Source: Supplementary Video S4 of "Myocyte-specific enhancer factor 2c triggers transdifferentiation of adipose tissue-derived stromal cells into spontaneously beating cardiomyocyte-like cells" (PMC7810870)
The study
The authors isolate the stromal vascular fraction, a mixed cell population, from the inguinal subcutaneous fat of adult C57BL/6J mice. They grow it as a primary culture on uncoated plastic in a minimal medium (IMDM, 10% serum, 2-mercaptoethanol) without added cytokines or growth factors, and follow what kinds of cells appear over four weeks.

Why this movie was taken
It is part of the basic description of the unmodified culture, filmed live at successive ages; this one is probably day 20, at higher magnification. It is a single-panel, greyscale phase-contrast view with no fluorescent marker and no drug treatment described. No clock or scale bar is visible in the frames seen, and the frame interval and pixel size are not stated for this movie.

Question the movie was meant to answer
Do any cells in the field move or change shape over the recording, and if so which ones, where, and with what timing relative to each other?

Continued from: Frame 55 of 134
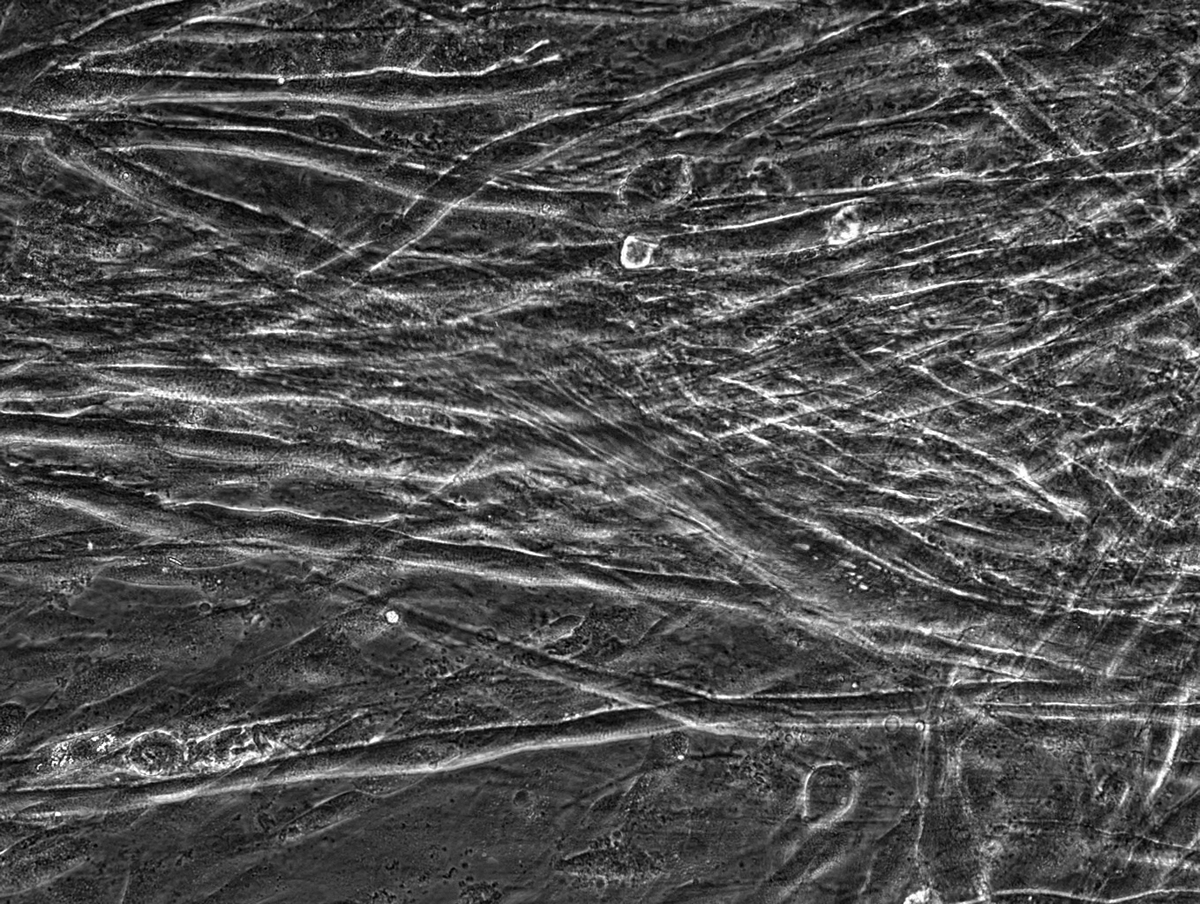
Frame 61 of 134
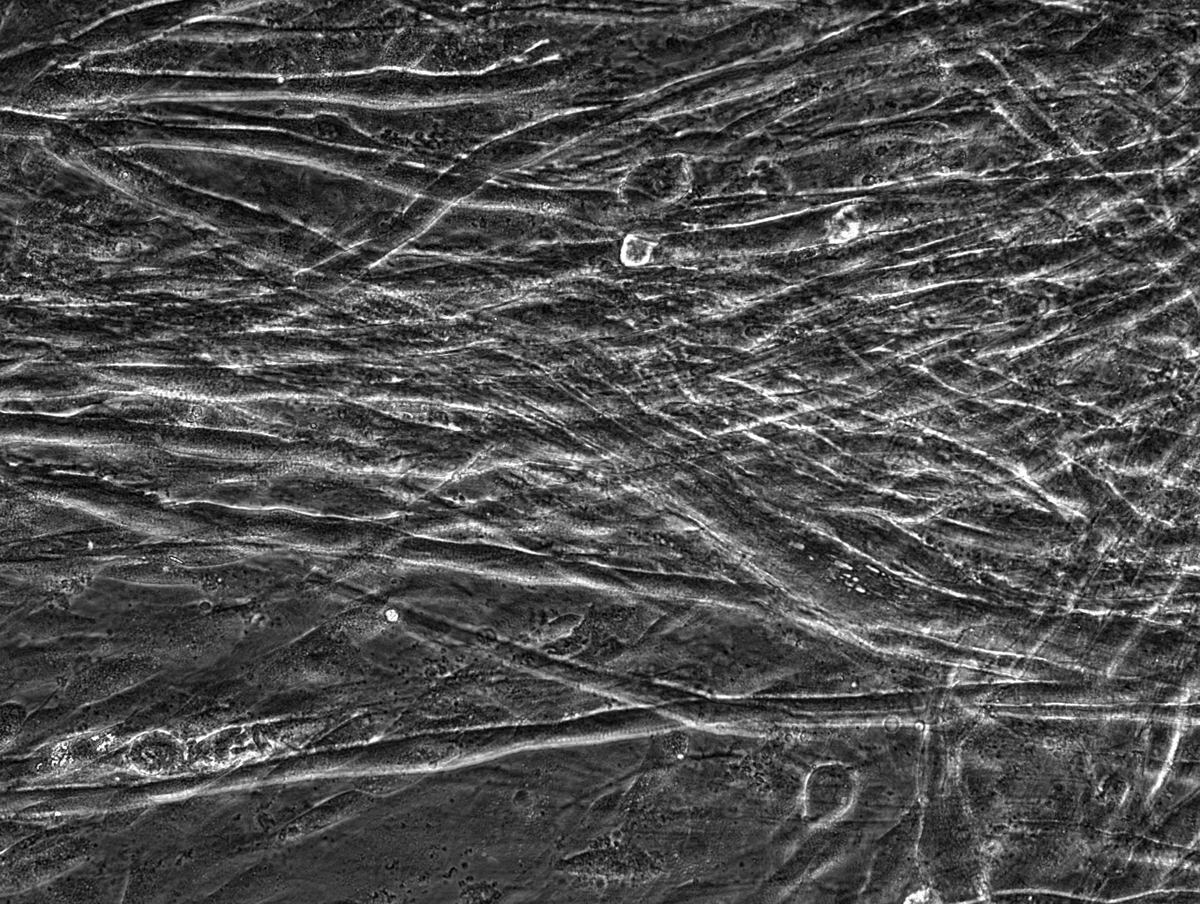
The central band finishes the contraction begun at frame 55 and returns to rest. Its crossing cells lose their smear at frame 56 but continue to shorten to frame 57, then relax quickly through 58 and 59 and are close to resting by 60 and 61, with separate fine edges resolved again. The inclusions farther along the band again trail the core by about a frame on the way back. Calcium is probably being cleared and cross-bridges released while stretched matrix and neighbours pull the band back to length. This contraction is a little weaker than the first, though it follows the longest rest so far, so rest alone does not make the next twitch stronger.

The weak outward tug on the far-end side of the sheet recurs at frames 60 and 61, just as the band reaches rest. It does not keep a fixed delay after the band's contractions, which favours a separate source over recoil.

The rounded cell and upper straps return in step with the band, and the granular cell stays put.

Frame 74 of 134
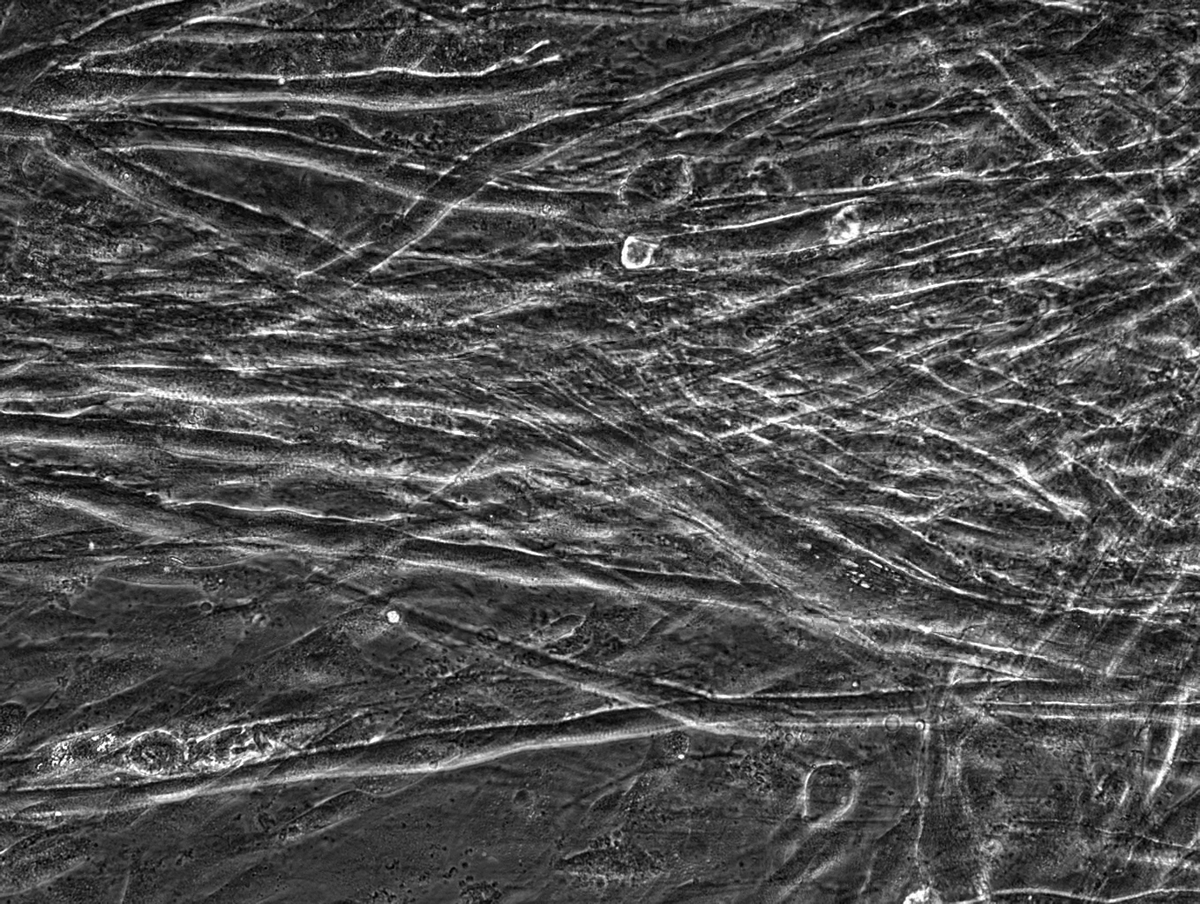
The central band rests almost motionless through frame 72 and then contracts. At frame 73 its crossing cells smear along the usual diagonal from a settled baseline, and by frame 74 they are sharp again but displaced, so 73 catches the fast stroke and 74 the shortened state. The inclusions farther along are carried by a similar distance, away from the core. The abruptness again fits a calcium-triggered actomyosin twitch.

The onset comes 18 frames after the one at frame 55, with no contraction, strong or weak, between them. The band therefore keeps skipping the eight- or nine-frame spacing of its early run, as an intermittent pacemaker or failing activation would.

The rounded cell near the core and the upper straps shift in step with the band by smaller amounts, probably towed. Part of the shift at frame 74 is shared with the weak outward tug, which recurs then, so the two sources can coincide. The granular cell shows no contraction.

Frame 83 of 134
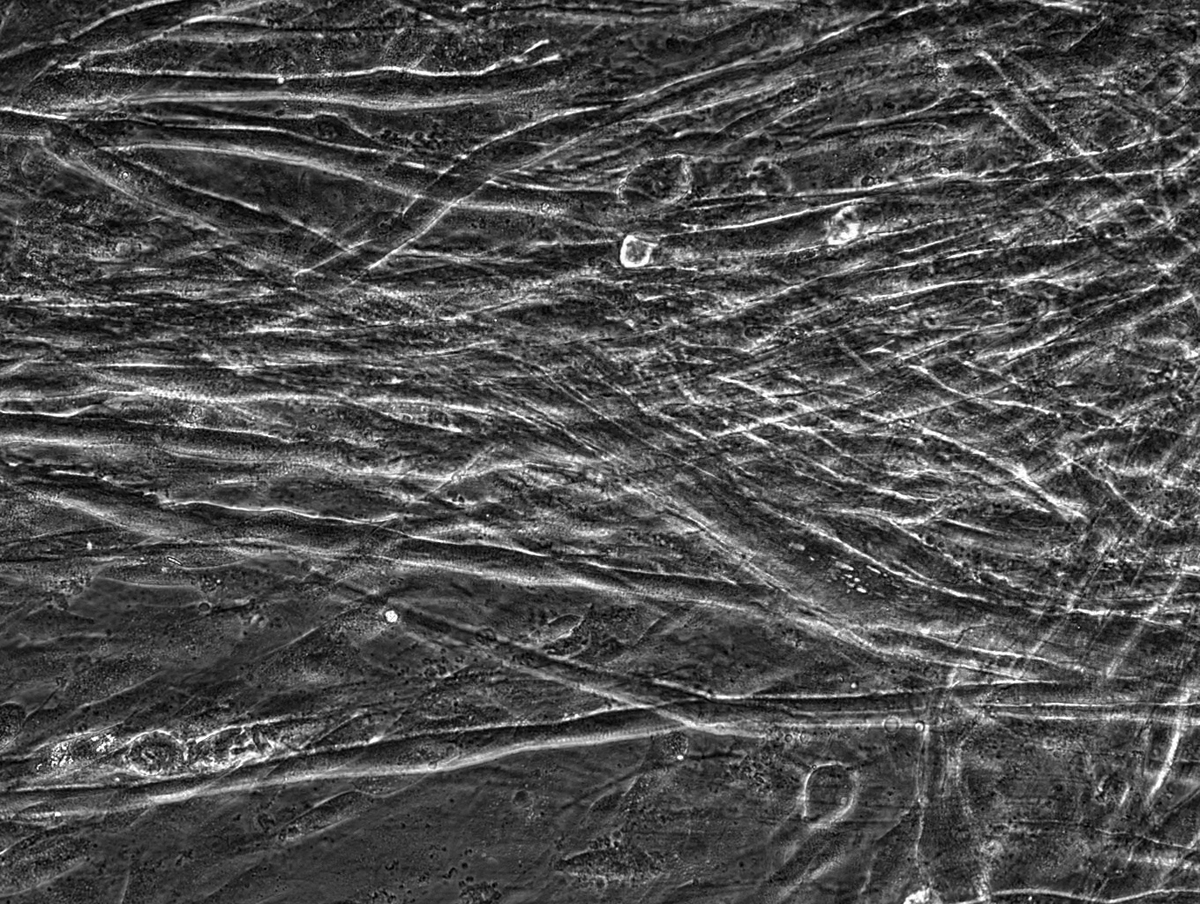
The central band contracts a second time before it has relaxed from the stroke at frame 73. Its crossing cells ease back only about a quarter of the way by frame 76, smear again at 77, and by 78 are displaced roughly 40 percent farther than at 74. They then relax through 79 to 82 and are near rest by 83, when a fine line crossing the core is resolved again.

The second movement runs in the shortening direction and exceeds the first, so it cannot be recoil. It is probably a new activation adding to remaining tension, either a second calcium release in the same cells or a second group firing about four frames later. Summation of this kind is familiar in skeletal muscle, where unfused tetanus is built from overlapping twitches (PMC5021327); working heart muscle usually resists it because it stays refractory for most of a contraction. A second cell group would give the same picture, so this cannot settle cell type.

The inclusions farther along the band return about a frame after the core. The rounded cell near the core is pulled farthest at frame 78, with the band, and the granular cell stays put.

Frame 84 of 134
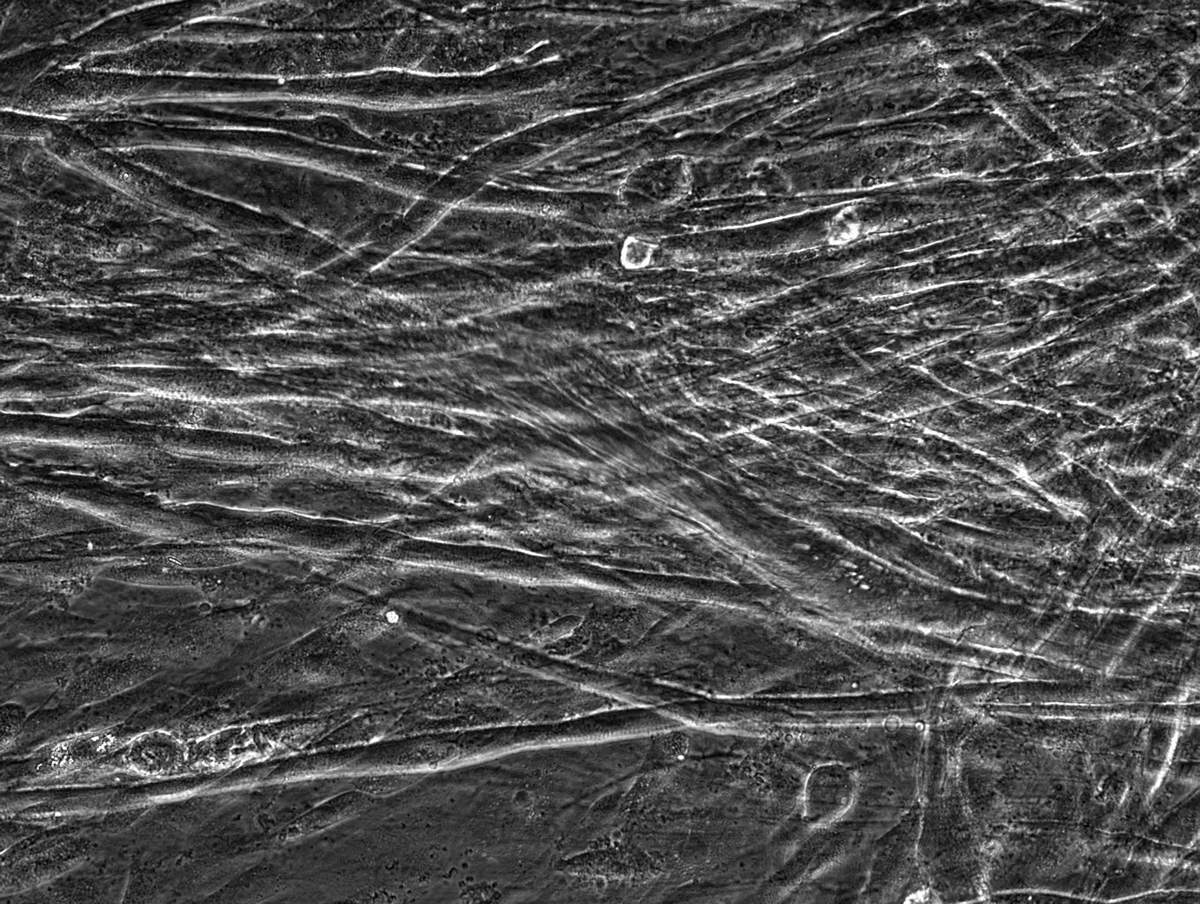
The central band twitches again, going from near rest to fast movement within one frame. Its crossing cells, resolved at frame 83, now streak along the usual diagonal, and the fine line across the core is lost. Such an onset again suggests a calcium-triggered actomyosin burst that starts as soon as the band has nearly re-lengthened.

The inclusions farther along the band move away from the core by almost as much as the core itself. Core and inclusions thus again shift together toward the band's far end, which strengthens the idea that part of the core is towed by cells shortening there, though the force-generating cells are still not identified.

This stroke follows the one at frame 73 by eleven frames and the second one at 77 by seven. The early run's eight or nine frames is therefore a rough guide at best.

The rounded cell near the core and the upper straps follow the band by smaller amounts, and the granular cell does not move, so no neighbour needs to contract by itself.

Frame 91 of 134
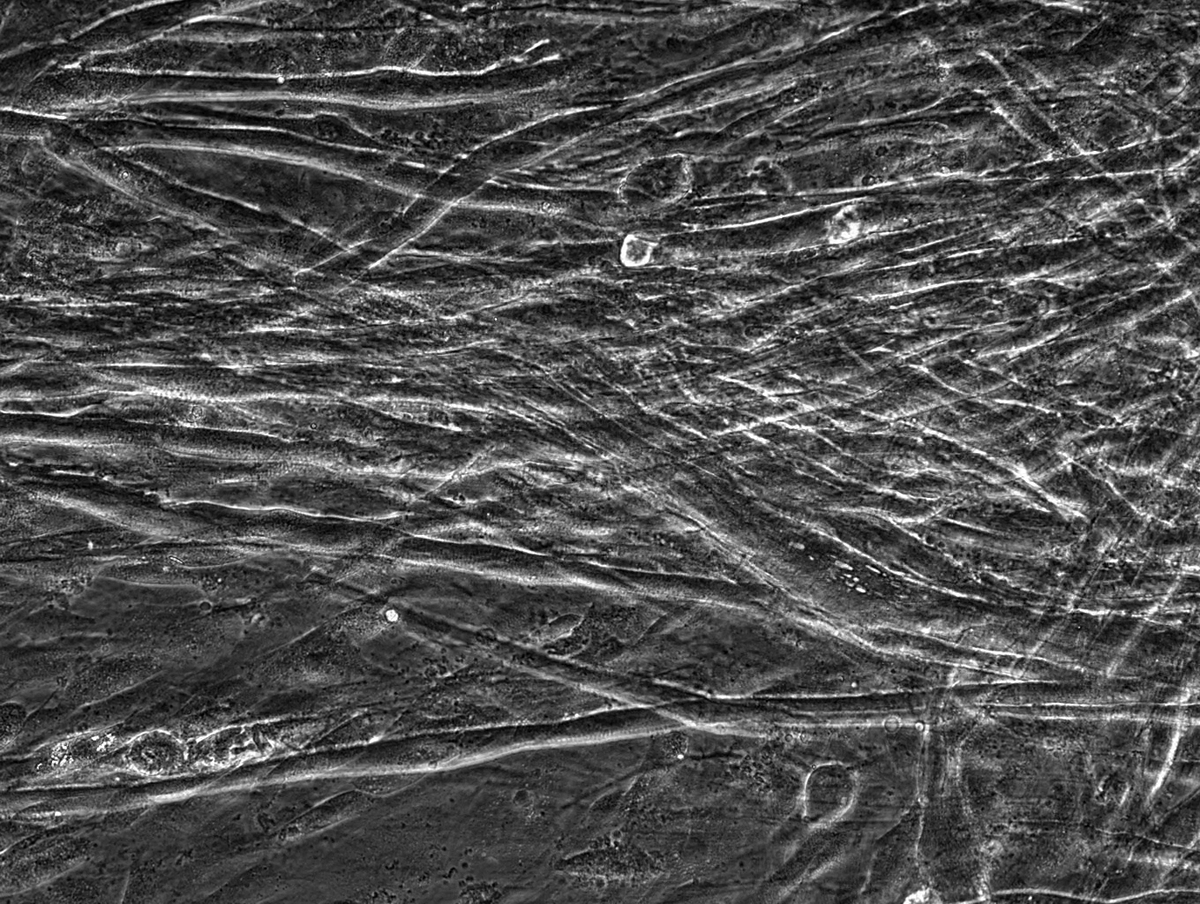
The central band reaches full shortening at frame 85 and then relaxes. Its crossing cells are sharp but farther displaced at 85 than during the smeared stroke at 84. They slide back from 86, pass half the displacement near frame 88 and are almost at rest by 91, with the fine lines across the core resolved. The inclusions farther along the band again return slightly later than the core. This repeats the quick stroke, short hold and slower relaxation seen before, probably as calcium is cleared and the stretched surroundings re-lengthen the band.

No second contraction is added during this relaxation, unlike at frame 77. The follower is therefore not an automatic consequence of each twitch, which fits an occasional extra activation.

The weak outward tug on the far-end side of the sheet returns at frame 91, slightly displacing cells that the band has just released. The rounded cell near the core and upper straps go back in step with the band, and the granular cell remains still.

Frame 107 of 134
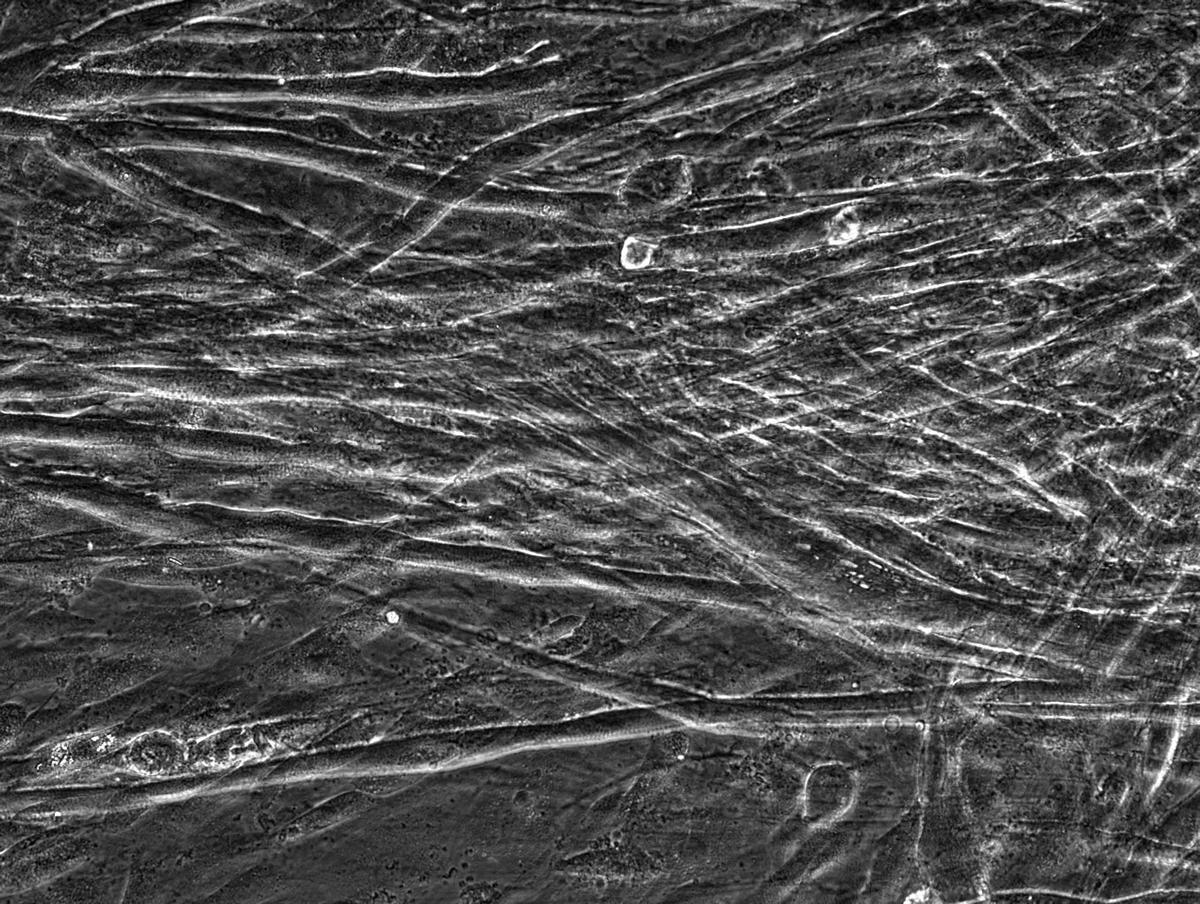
The central band rests for more than a dozen frames and then contracts again. Its crossing cells stay at their resting arrangement through frame 105, smear along the usual diagonal at 106, and by 107 are displaced much of the way to full shortening. The inclusions farther along move a comparable distance away from the core. The onset is again fast enough for a calcium-triggered actomyosin twitch.

This stroke comes 22 frames after the one at frame 84, and no contraction, even a weak one, occurs between. The band therefore alternates runs of activity with long pauses, as an intermittent pacemaker or repeated activation failure would; a fixed eight- or nine-frame period does not describe it.

During the pause, the weak outward tug appears again at frames 97 and 98. It continues while the band is silent, which is good evidence that the two movements have different sources.

The rounded cell near the core and upper straps follow the new contraction by smaller amounts, and the granular cell stays in place.

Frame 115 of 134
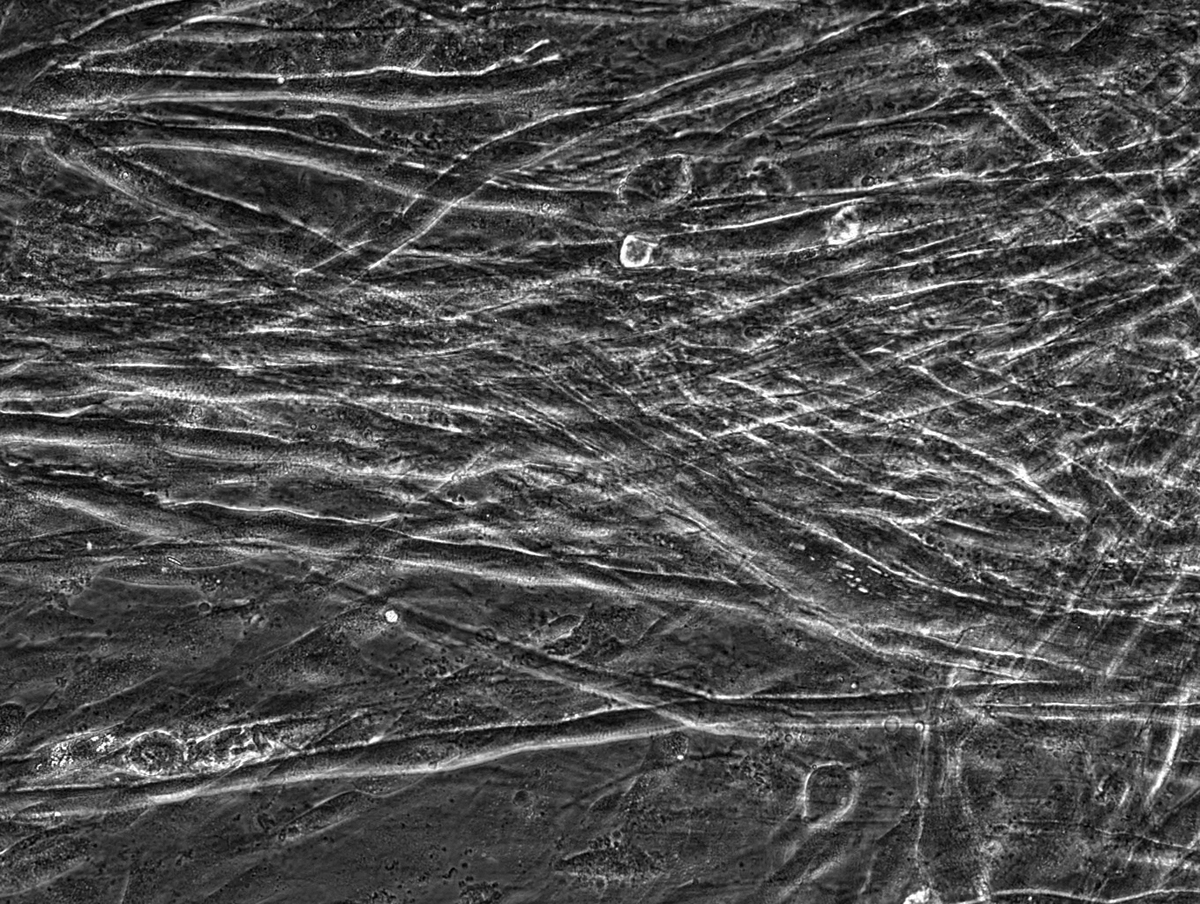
The central band contracts a second time before recovering from the twitch that began at frame 106, then relaxes. Its crossing cells ease back slightly through 108 and 109, smear again at 110, and by 111 and 112 are displaced clearly farther than at the first peak. They hold briefly, pass half the displacement by about 114 and approach rest at 115, with the fine line across the core back.

This repeats the pair at frames 73 and 77: a four-frame gap, an unfinished relaxation and a larger second movement in the shortening direction. Recoil cannot produce that. A second calcium release adding to remaining tension, or a neighbouring cell group firing late, would both do so; the twitches at 55 and 84 had no such follower, so the extra activation is occasional.

The rounded cell and the tissue below it are pulled farthest at 111, roughly in proportion to the band's larger shortening, so no new cells need to have joined in. The inclusions again return a little after the core, and the granular cell stays still.

